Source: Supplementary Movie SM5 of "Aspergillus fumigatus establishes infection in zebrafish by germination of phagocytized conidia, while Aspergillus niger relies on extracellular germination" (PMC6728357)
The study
The authors inject conidia (spores) of Aspergillus fumigatus or A. niger into the hindbrain ventricle of zebrafish embryos at about 28-30 hours post fertilization, and compare how infection develops and how innate immune cells interact with the fungus.

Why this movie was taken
To follow both leukocyte types and the fungus at a later stage of A. fumigatus infection. The embryo is a dual reporter: macrophages red (mpeg1, membrane-bound mCherry), neutrophils green (mpx:GFP). The fungus also carries a red fluorescent protein, not membrane-bound; the authors separate fungus from macrophages by shape and signal brightness. The standard dose is 150 conidia. The live, anaesthetised embryo is in agarose; confocal fluorescence (20x objective) is overlaid on brightfield (grey). Single panel. The printed clock runs from 24:00 to 39:59 (hours:minutes post infection). White arrows were added by the authors; their meaning is not stated. No scale bar; frame interval not stated.

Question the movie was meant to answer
What do the fungus, macrophages and neutrophils do between 24 and 40 hours post infection, and where are they relative to each other?

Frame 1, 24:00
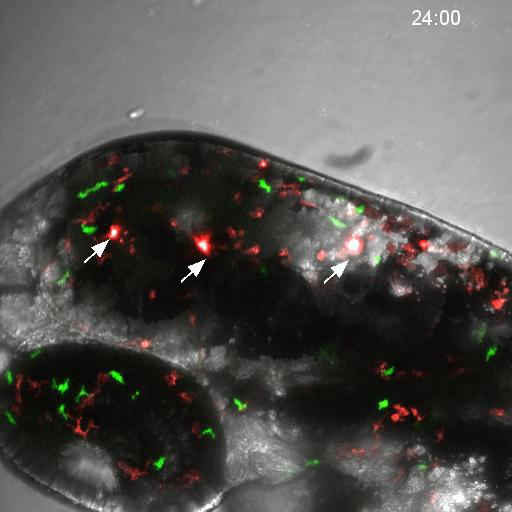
The system is the head of a living zebrafish embryo, about two days old, fighting a mould with innate immunity alone, since functional lymphocytes come later. In other work in zebrafish larvae, macrophages cluster around *A. fumigatus* spores, inhibit germination and so shelter them from neutrophil killing, while neutrophils are recruited mainly once spores germinate [PMC6091969]. The movie asks which side of that balance this infection takes between 24 and 40 hours.

At 24 hours the fungus appears confined to a few compact foci. The three arrowed spots, one in the hindbrain region and two further forward in the head, are much brighter than the mpeg1-labelled macrophages and rounded, as expected for clustered conidia; a smaller, unarrowed bright spot at the posterior edge of view may be another. None shows a clear filament, so germination is absent or too early to resolve. The dimmer, irregular macrophages are spread through the head, some of them around the hindbrain focus, though broad dim patches that coincide with dark cells there may be autofluorescent pigment cells. Neutrophils, marked by mpx:GFP, are scattered singly over the brain, eye and ventral head. Some lie near the foci, but none form a cluster there, so no concentrated neutrophil attack is under way yet.

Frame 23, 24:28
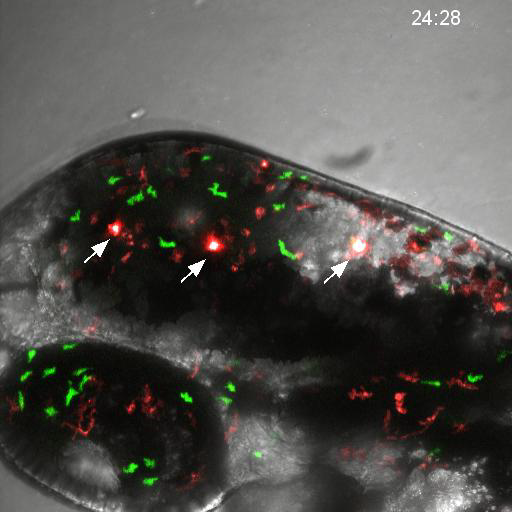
Neutrophils are searching this head quickly without committing to the fungus. Those marked by mpx:GFP change shape and are redistributed across the brain within minutes. Several gather briefly at the front edge of the hindbrain, then disperse. One overlaps the anterior focus at 24:23, but none does at 24:28, so this was either a brief contact or a pass at another depth. Neutrophils stay numerous over the eye too, so the foci are not drawing them in strongly; perhaps the fungus exposes little surface that they recognise.

Macrophages also extend and retract processes, and several remain near the foci. The middle focus creeps steadily backward while the head outline stays still. Conidia cannot crawl, so a macrophage is probably carrying this cluster, although tissue displacement could contribute. All three foci remain compact and without filaments, giving no sign of invasive growth; half an hour is too short to tell dormancy from slow germination.

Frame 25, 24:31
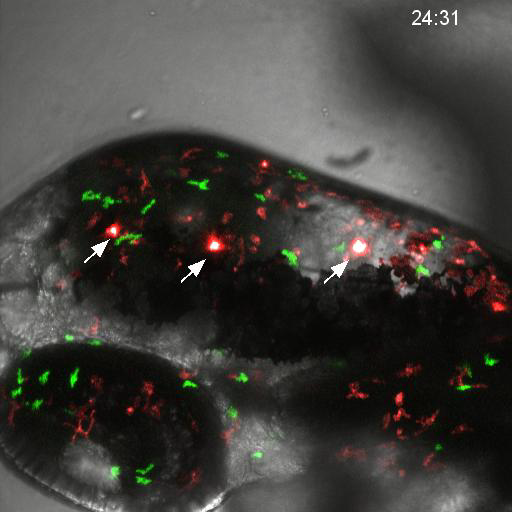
Neutrophils are probing the fungus but not staying on it. At 24:28 the mpx:GFP signal overlapped the front edge of the hindbrain focus. By 24:31 a dim neutrophil lies just in front of that focus with a gap between them, so the same cell probably touched it, or passed above or below, and moved off. Another elongated neutrophil now lies against the anterior focus, while the middle focus has none beside it. These are single visits, with no swarm like those reported in other tissues when early arrivals release recruiting signals such as LTB4. The conidia may be hidden inside macrophages, but this view cannot show that.

The foci remain compact, without filaments, and barely move. The hindbrain focus and nearby macrophages look brighter, but the brightfield focus and shading changed at the same time, so this is not evidence of fungal growth or macrophage recruitment.

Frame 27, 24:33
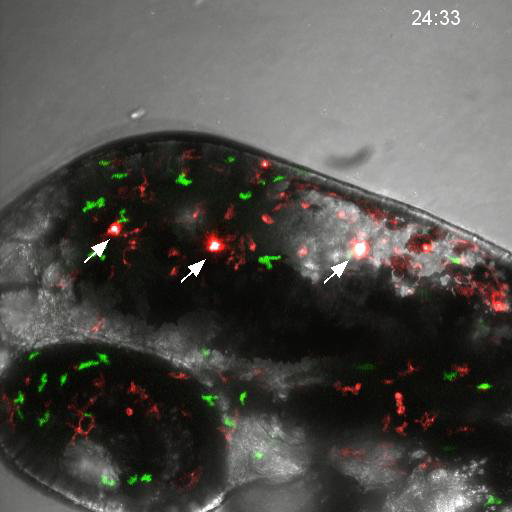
Neutrophil visits to the fungus remain brief and unshared. The elongated neutrophil that lay beneath the anterior focus is no longer there, and a compact one now lies close to its dorsal side; the same cell may have crawled around it, or another replaced it. A third neutrophil has probably left the front of the hindbrain and moved toward the middle focus, but stops well short of it. Only a faint mpx:GFP trace borders the hindbrain focus, so no attack is building there.

A branched macrophage beside the anterior focus and several behind the middle one are reshaping their processes, consistent with surveillance, though uptake cannot be seen. The middle focus moves too little in two minutes to judge its motion; at its earlier pace it would have advanced only slightly, so this does not show that a carrier has stopped. No focus shows a filament.

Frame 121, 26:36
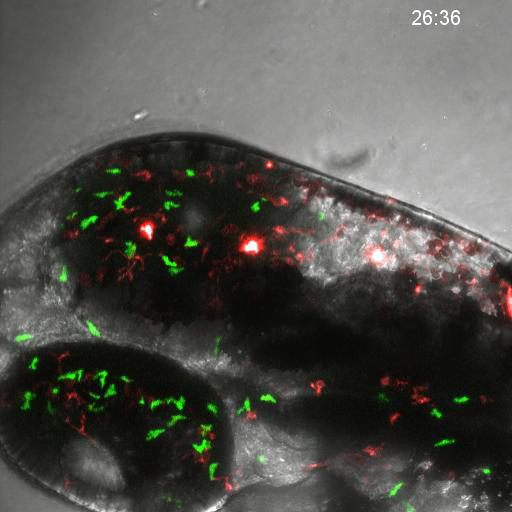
Neutrophils are accumulating in the brain and returning to the fungus in short bouts, but still not holding it. Their number over the brain roughly doubles, from about six to twelve, while the number over the eye stays near eleven or twelve. A small group reached the middle focus by 24:54, and mpx:GFP overlapped it from 24:57 to 25:05, then again briefly at 26:05 and 26:20. At the anterior focus, one touched at 25:36, then several lined up dorsally at 26:15 with mpx:GFP overlapping the fungus; by 26:36 none remain attached. Recruitment signals reach the brain but are probably too weak at each focus to sustain a swarm.

Branched macrophages keep remodelling around the anterior foci, whose outlines have become more angular or lobed. Swelling, early germination, rotation or an overlapping macrophage could explain that; no hypha is resolved.

All three arrowed foci shift backward, the front two furthest, while a pale brain landmark between them moves only about a tenth as far as the middle focus. Tissue displacement is therefore too small, and macrophages are probably carrying the spore clusters. From about 24:38 a large, very bright, unarrowed body, probably a fourth cluster, enters at the posterior edge of view; a neutrophil overlaps it around 25:02.

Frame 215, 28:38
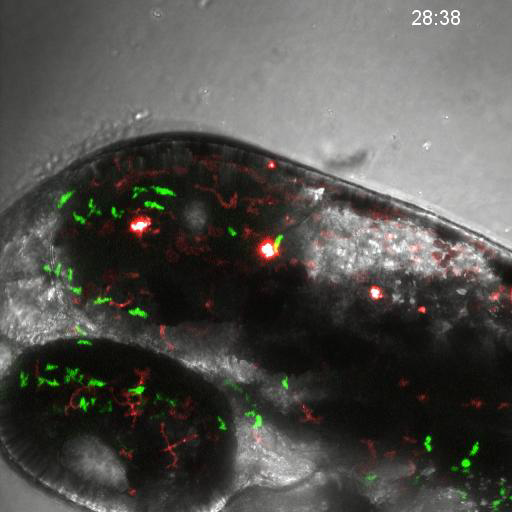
Neutrophils still attack the fungus only in passing. They overlap the anterior focus in at least five separate bouts, at 26:52 to 26:57, 27:15, 27:25, 27:43 and 28:17, none lasting longer than about five minutes. The middle focus is touched at 28:02, and by 28:38 an elongated neutrophil presses against its rear, its mpx:GFP overlapping the fungus. About as many neutrophils are spread over the brain as over the eye, so the recruits stay in the region without massing on any focus.

Macrophages now extend longer branches. The one below the anterior focus elongates toward the eye, and others over the eye spread wide arms. These branches are dim and change within minutes, so they are not hyphae. The anterior focus is broader and lobed, leaving early germination possible.

The foci no longer move together: the front one shifts slightly forward, the middle one keeps creeping backward, and the hindbrain one drifts back and ventrally, then forward. Such separate paths fit separate macrophage carriers, though a nearby small spot partly shares the hindbrain movement, so local tissue shift may contribute. The bright body at the posterior edge slips out of view by about 28:00.

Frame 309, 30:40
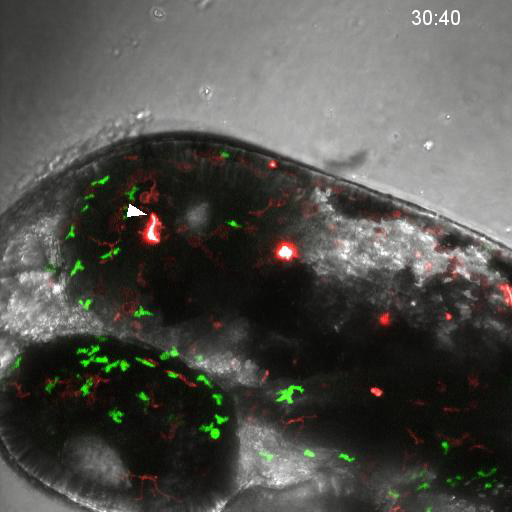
The anterior fungal cluster has germinated, at least in part: a hypha now grows from a focus that was a broad, lobed clump two hours ago. The clump narrowed and lengthened by 29:38, tapered dorsally by 30:19, where the authors' arrow appears, and is now a thin, curved filament rising from a thicker base, presumably the parent spores. It stays far brighter than macrophage branches and keeps its axis for an hour, so a passing macrophage process is unlikely. This supports early germination as the cause of the earlier lobing.

Germination is not synchronous. The middle focus remains rounded while moving backward, and the hindbrain focus, shifted back and ventrally, shows no filament; its dimming may be a depth change. Local differences in macrophage containment could explain this, but containment is not visible.

Neutrophils have not yet responded in force. The one at the middle focus left by 28:59, and one overlapped the germinating fungus at 30:19 but was off it by 30:40. Many more remain over the eye, some now along its rear margin.

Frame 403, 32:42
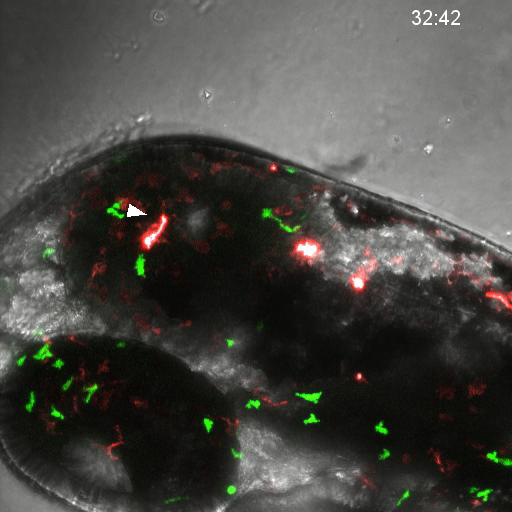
The germinated fungus is extending steadily, and neutrophils are still not massing on it. By 31:01 the hypha leans backward; it keeps its thick base and lengthens by roughly 40% between 30:40 and 32:42. Neutrophils overlap it at 30:45 to 30:50, 31:32 to 31:40, 31:50 and 32:21, leaving each time without visible damage; at 32:42 one lies just below its base. Meanwhile their number over the brain falls from about nine to five, and they thin over the eye, so the exposed hypha has not triggered a swarm.

From about 31:00 a straight, very bright filament is visible at the posterior edge, where the large bright body had left the view. It persists while macrophage branches remodel, so this site has probably germinated too, at about the same time as the anterior one.

The other two foci converge. The middle one moves backward and becomes broader and lobed from 31:42, perhaps through swelling, regrouping of spores or early germination. The hindbrain focus reverses, moving forward and dorsally, with dim, macrophage-like signal trailing from it at 32:42. These opposing paths favour macrophage transport, although a small spot below the hindbrain focus also moves forward and dorsally, so local tissue shift may still contribute.

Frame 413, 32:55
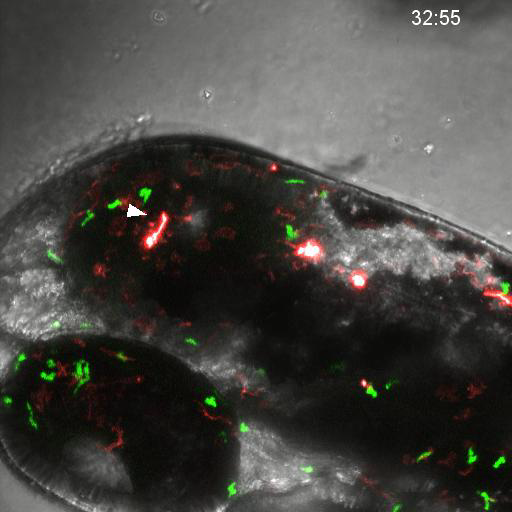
Neutrophils now inspect the hypha from base to tip but still do not hold it. The one below its base touches it at 32:45; by 32:50 the base is free and mpx:GFP overlaps the tip, and by 32:53 the hypha is clear. One neutrophil may have crawled along it, or a second may have come from the dorsal pair nearby. The hypha keeps its length and shape, so these contacts cause no visible damage, while 13 minutes is too short to judge growth. Dim, fleck-like signal along its front side persists, perhaps membrane of a macrophage clinging to it.

Elsewhere, a neutrophil settles close to the front of the middle focus, and another meets the small bright spot below the hindbrain focus by 32:53 and is still beside it at 32:55. That spot shifts slightly and elongates, so it may be a spore or small cell being pulled. The dim signal trailing from the hindbrain focus has gone while the focus barely moves, so it is weaker evidence for macrophage transport than I suggested.

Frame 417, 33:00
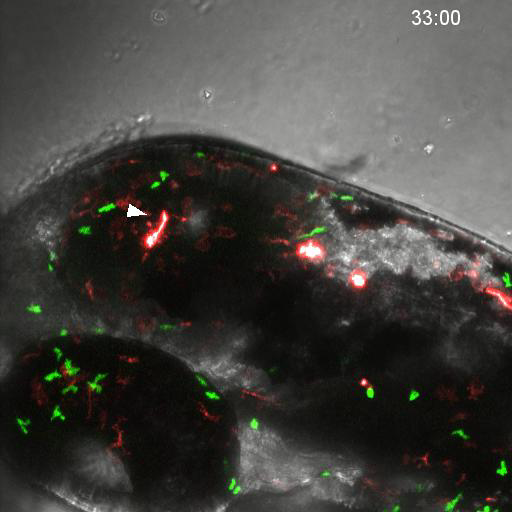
Neutrophils are sampling the fungus by crawling over and past it, with contacts lasting minutes at most. The one in front of the middle focus reaches its front-dorsal edge at 32:58, then by 33:00 has stretched backward along its dorsal side, just clear of it. That elongated shape fits a cell migrating past rather than one spread on a target. Near the hypha, the closest dorsal neutrophil lengthens and then probably moves farther dorsally, leaving the filament untouched and unchanged.

The longest visit is at the small spot below the hindbrain focus. A neutrophil there since 32:53 partly overlaps it at 32:58, then rounds up just beneath it, so it may be probing a spore or debris; uptake is not shown.

Both rounded foci hold their positions, without resolved filaments. The bright filament at the posterior edge has now persisted for two hours, with a neutrophil close beside it; adjoining dim signal that makes it look forked from one frame to the next is probably a macrophage, while the constant bright shaft suits a hypha.

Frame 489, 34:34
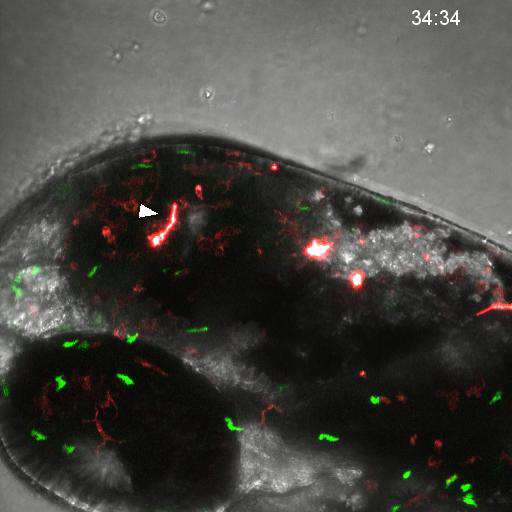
The hypha keeps growing at about its earlier pace, and the neutrophils are doing little to stop it. Its tip extends dorsally and its shaft curves, lengthening by roughly a quarter since 33:00. The thick base shifts only slightly, so this is more than displacement. Dim mpeg1-like flecks around the base may be macrophage membrane, a possible restraint, but growth has neither slowed nor sped up.

Neutrophils patrol nearby without engaging: one overlaps the hypha briefly at 33:18, and three gather below the base at 34:18, one of them touching it at 34:21, then they largely disperse. Others reach the middle focus around 33:34 and 33:55 and leave. The small ventral spot is revisited around 34:03, then left again, so attraction there is recurrent but weak.

The middle focus is irregular but lacks a resolved filament, and the hindbrain focus stays compact. The filament at the posterior edge swings from pointing dorsally to pointing forward and slightly ventrally, and keeps its straight, bright tip. An angle change without retraction or reshaping suits a stiff hypha being moved by the tissue or cells around it.

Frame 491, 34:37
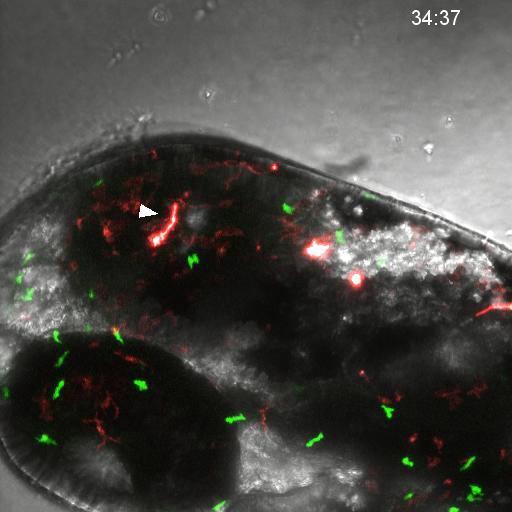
Neutrophils are regrouping around the fungus within minutes, but none has clearly attached. One now lies close to the rear-dorsal side of the middle focus, with a narrow gap, where only a faint mpx:GFP trace was seen at 34:34. Another is brighter farther forward and dorsal, and a dim one lies over the hindbrain behind; each may have crawled in or risen into the imaged depth. Below and behind the hypha, a compact neutrophil replaces a faint signal, while the pair dorsal to the filament has left that position. This fits continued searching under weak local cues, not a swarm.

The hypha keeps its length and curve, as expected over three minutes of slow growth. The compact mpeg1-like cell behind its tip has gone from there and a smaller spot lies nearer the tip, perhaps the same macrophage reshaping. The forked structure at the posterior edge is unchanged while macrophage branches elsewhere remodel, which modestly strengthens the hyphal reading. Both rounded foci hold still.

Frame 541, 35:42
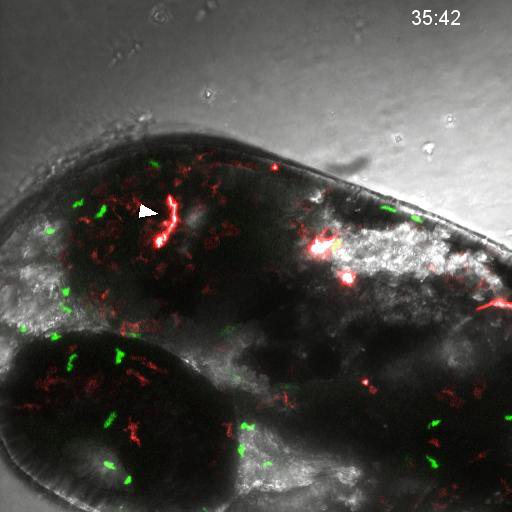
Neutrophils are now returning to the middle focus so often that it looks like a local target, though still for only one or two cells at a time. The mpx:GFP signal overlaps it at 34:47 and 35:00, without a break from 35:08 to 35:18, when two neutrophils lie on opposite sides of it at once, and again at 35:32 and 35:39 to 35:42. One lingering cell or successive visitors would both fit, and neither shows killing. Dim, arm-like signal now surrounds this focus, probably macrophage membrane, although short germ tubes cannot be excluded. The hindbrain focus moves forward, narrowing the gap between them, with no filament.

The hypha lengthens by about 15% in an hour, the same steady pace as before, and its tip now bends forward. Neutrophils meet the tip around 35:29 to 35:34 but are gone by 35:42, leaving it intact, so growth continues without evident neutrophil damage. The small ventral spot is also briefly revisited.

The filament at the posterior edge stays bright and in place despite changing angle, and neutrophils touch the tissue beside it without holding on, so the second hypha is treated much like the first.

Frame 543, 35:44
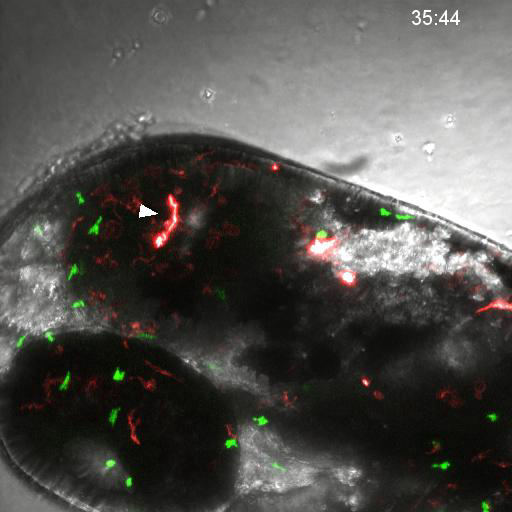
The middle focus keeps a neutrophil beside it, but that neutrophil is moving rather than gripping. The mpx:GFP signal that overlapped its rear side at 35:42 is gone, and by 35:44 a compact neutrophil touches its dorsal edge. The same cell probably crawled around the focus in two minutes, which favours lingering inspection over separate visitors, although a replacement from another depth would look the same. The focus itself is not visibly altered.

The hypha gets no such attention: the closest neutrophils stay toward the front of the brain, and its length and bend are unchanged, as expected over so short a time.

Macrophages are remodelling nearly as fast as neutrophils move. Over the eye, one stretches from a branched to a thin, elongated form, and another rounds up with a trailing process, while the filament at the posterior edge holds its shape. That contrast again favours a hypha there. At the eye's rear margin a neutrophil moves against a macrophage, probably a chance meeting during patrol, since no fungus is evident there.

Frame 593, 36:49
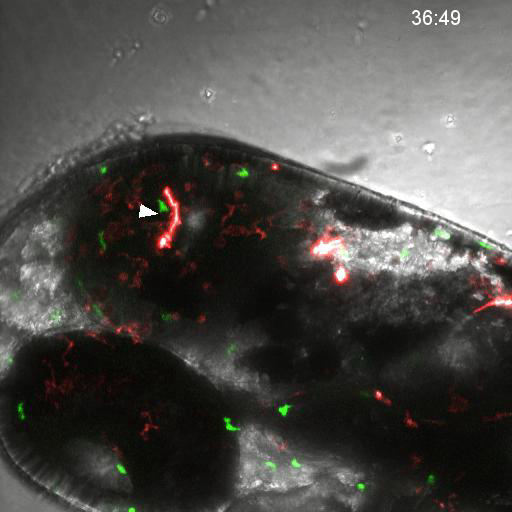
A neutrophil now appears to circle the middle focus, while the hypha keeps lengthening steadily despite other visits. The focus is left alone from about 35:50, but from 36:28 mpx:GFP lies along its rear-dorsal side, overlaps it by 36:31, moves beneath it from 36:36, reaches its front at 36:44, its dorsal side at 36:47 and its rear by 36:49. One cell crawling around the focus for about twenty minutes fits best, though successive visitors would look similar. That restores the idea of a persistent local target. The focus stays irregular with branched edges and, from about 36:20, a straight bright rearward prong, either a germ tube or macrophage membrane; the hindbrain focus edges closer.

A neutrophil reaches the front of the hypha's base at 35:55, and mpx:GFP overlaps the base at 36:05 to 36:08, but the base is clear by 36:18; another lies against the front of the shaft at 36:49. The tip meanwhile extends dorsally, so brief contact neither stops growth nor visibly breaks the filament.

Neutrophils also meet the posterior filament around 36:18 and the small ventral spot at 36:28, then leave both. Overall they thin over the brain and eye.

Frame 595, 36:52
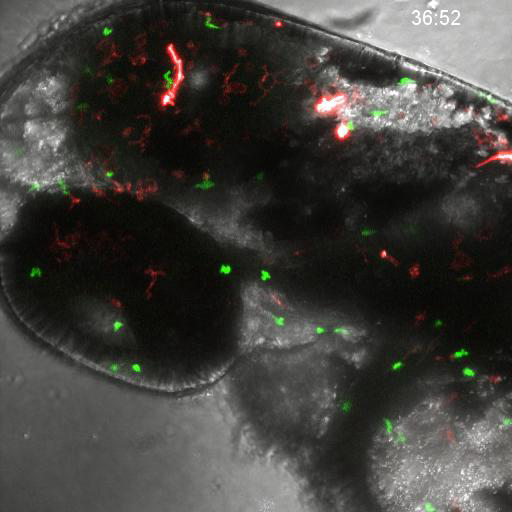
Neutrophils around the hindbrain are moving toward the two rounded foci, and one now touches the hindbrain focus. The field was re-aimed ventrally, so the jump of all the fungus together is not migration. Relative to the fungus, the faint mpx:GFP behind the middle focus is replaced by a neutrophil at the rear-dorsal edge of the hindbrain focus, probably the same cell crawling between targets. Two others appear farther forward, one stretched toward the foci. This fits a shared local cue, but three minutes cannot separate it from patrol.

At the hypha, the neutrophil stays along the front of the shaft but extends toward the base, again inspecting the wall without visible damage. Length and curve are unchanged. The middle focus now shows two straight, bright rearward prongs, which favours short germ tubes over macrophage membrane, though sharper focus could contribute.

The newly visible tissue around the heart and yolk contains scattered neutrophils but no evident hypha; these cells were outside the earlier view, not newly recruited.

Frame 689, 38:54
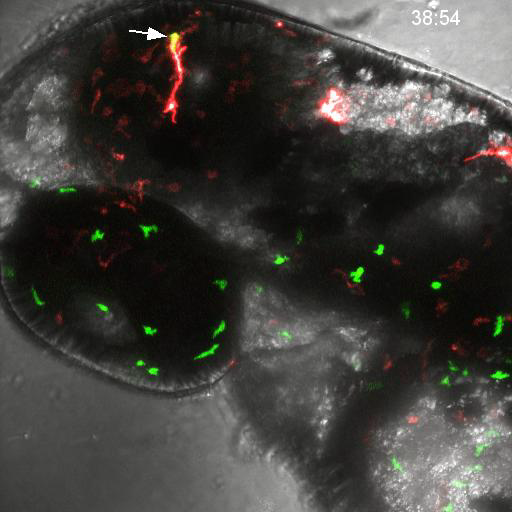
The hypha speeds up and branches, and then a neutrophil seizes its growing tip. From about 36:55 to 38:18 the tip advances roughly twice as fast as before. A second germ tube emerges below the base from about 37:00, and a side branch buds just below the tip around 38:15. Neutrophils cross the hypha repeatedly, at 37:15 to 37:23, 37:28 to 37:31, 37:57, 38:02 and 38:10, the last sweeping over the tip minutes before the bud appears. In vitro, contact with neutrophils makes *A. fumigatus* branch near the contact, mostly within 5 to 25 minutes [PMC5261818]; this timing fits, but is one event. From 38:20 mpx:GFP stays on the tip in every frame to 38:54, where the authors' arrow points, and the tip stops advancing.

The hindbrain focus closes on the middle one until they touch by about 38:36 and form one irregular mass by 38:54, probably gathered by macrophages; neutrophils touch one or the other many times on the way. The middle focus's prongs persist and splay into a fork, which favours germ tubes, without excluding packed macrophage membrane. The posterior filament swings without clear net extension, but side processes appear near its base.

Most neutrophils remain over the eye and near the heart and yolk, so one cell, not a swarm, holds the tip.

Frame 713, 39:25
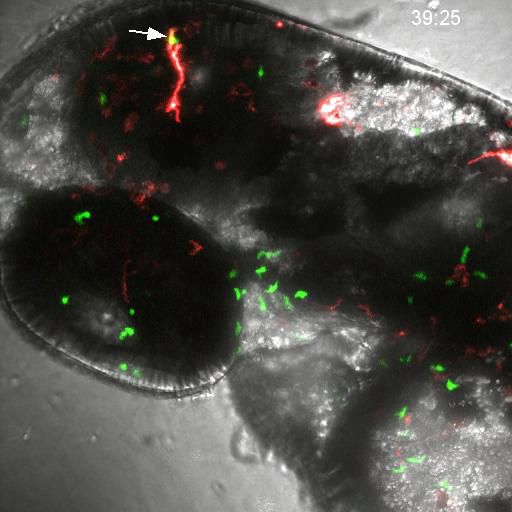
One neutrophil is now holding on to the hypha, the first sustained engagement in this movie, and the tip has stopped growing. The mpx:GFP signal overlaps the tip region in every frame, so with the earlier overlap the contact has probably lasted about 65 minutes, while other neutrophils relocate within five. A short stretch of fungus shows beyond the neutrophil at 39:25, but the distance from base to tip has not increased since the contact began, after an hour and a half of fast growth. A single cell may be restraining a filament too long to swallow. The untouched germ tube below the base has nearly stopped as well, however, so injury to the whole fungus, poor nutrition, a barrier at the dorsal brain surface or growth out of plane could also contribute. Killing is not evident.

The attack stays solitary. Neutrophils near the merged fungal mass around 39:04 to 39:22 do not remain, and the mass becomes more compact and rounded, perhaps as macrophages reshape around it. Instead, from 39:15 neutrophils gather at the eye's rear margin, where no fungus is evident, then spread into the tissue just behind. That suggests a shared migration route or a separate local cue, not a swarm on the hypha. The posterior filament persists.

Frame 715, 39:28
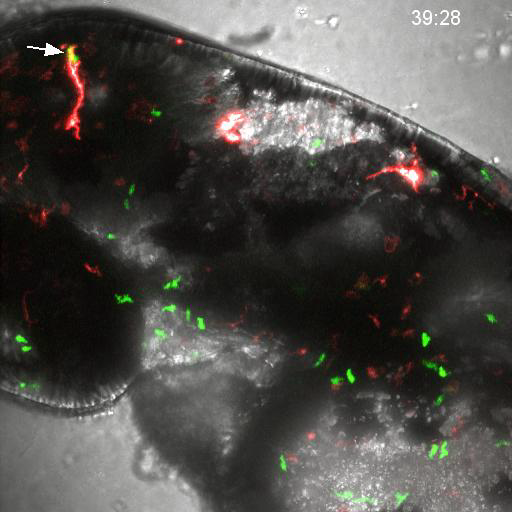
The same hypha remains under single-cell attack, with mpx:GFP still overlapping its tip and now covering the very end. The short stretch of fungus beyond the neutrophil at 39:25 was therefore probably uncovered for a moment as the cell shifted, not new growth, which fits the stalled tip. Filament length is unchanged over three minutes, and no damage shows.

Re-aiming toward the trunk reveals that the posterior filament arises from a compact, very bright body that also sends out shorter processes. It is probably the bright body seen at that edge during the first hours, so this fits a spore cluster that has since germinated, although adhering macrophage membrane could add to the outline. One neutrophil lies just behind it, apparently without overlapping.

Neutrophils leave much of the eye's rear margin, and a few appear dorsally between eye and brain, where none were visible before. This favours a migration route over a lasting target there, though changes in depth could contribute. Neutrophils newly visible farther back were not necessarily recruited.

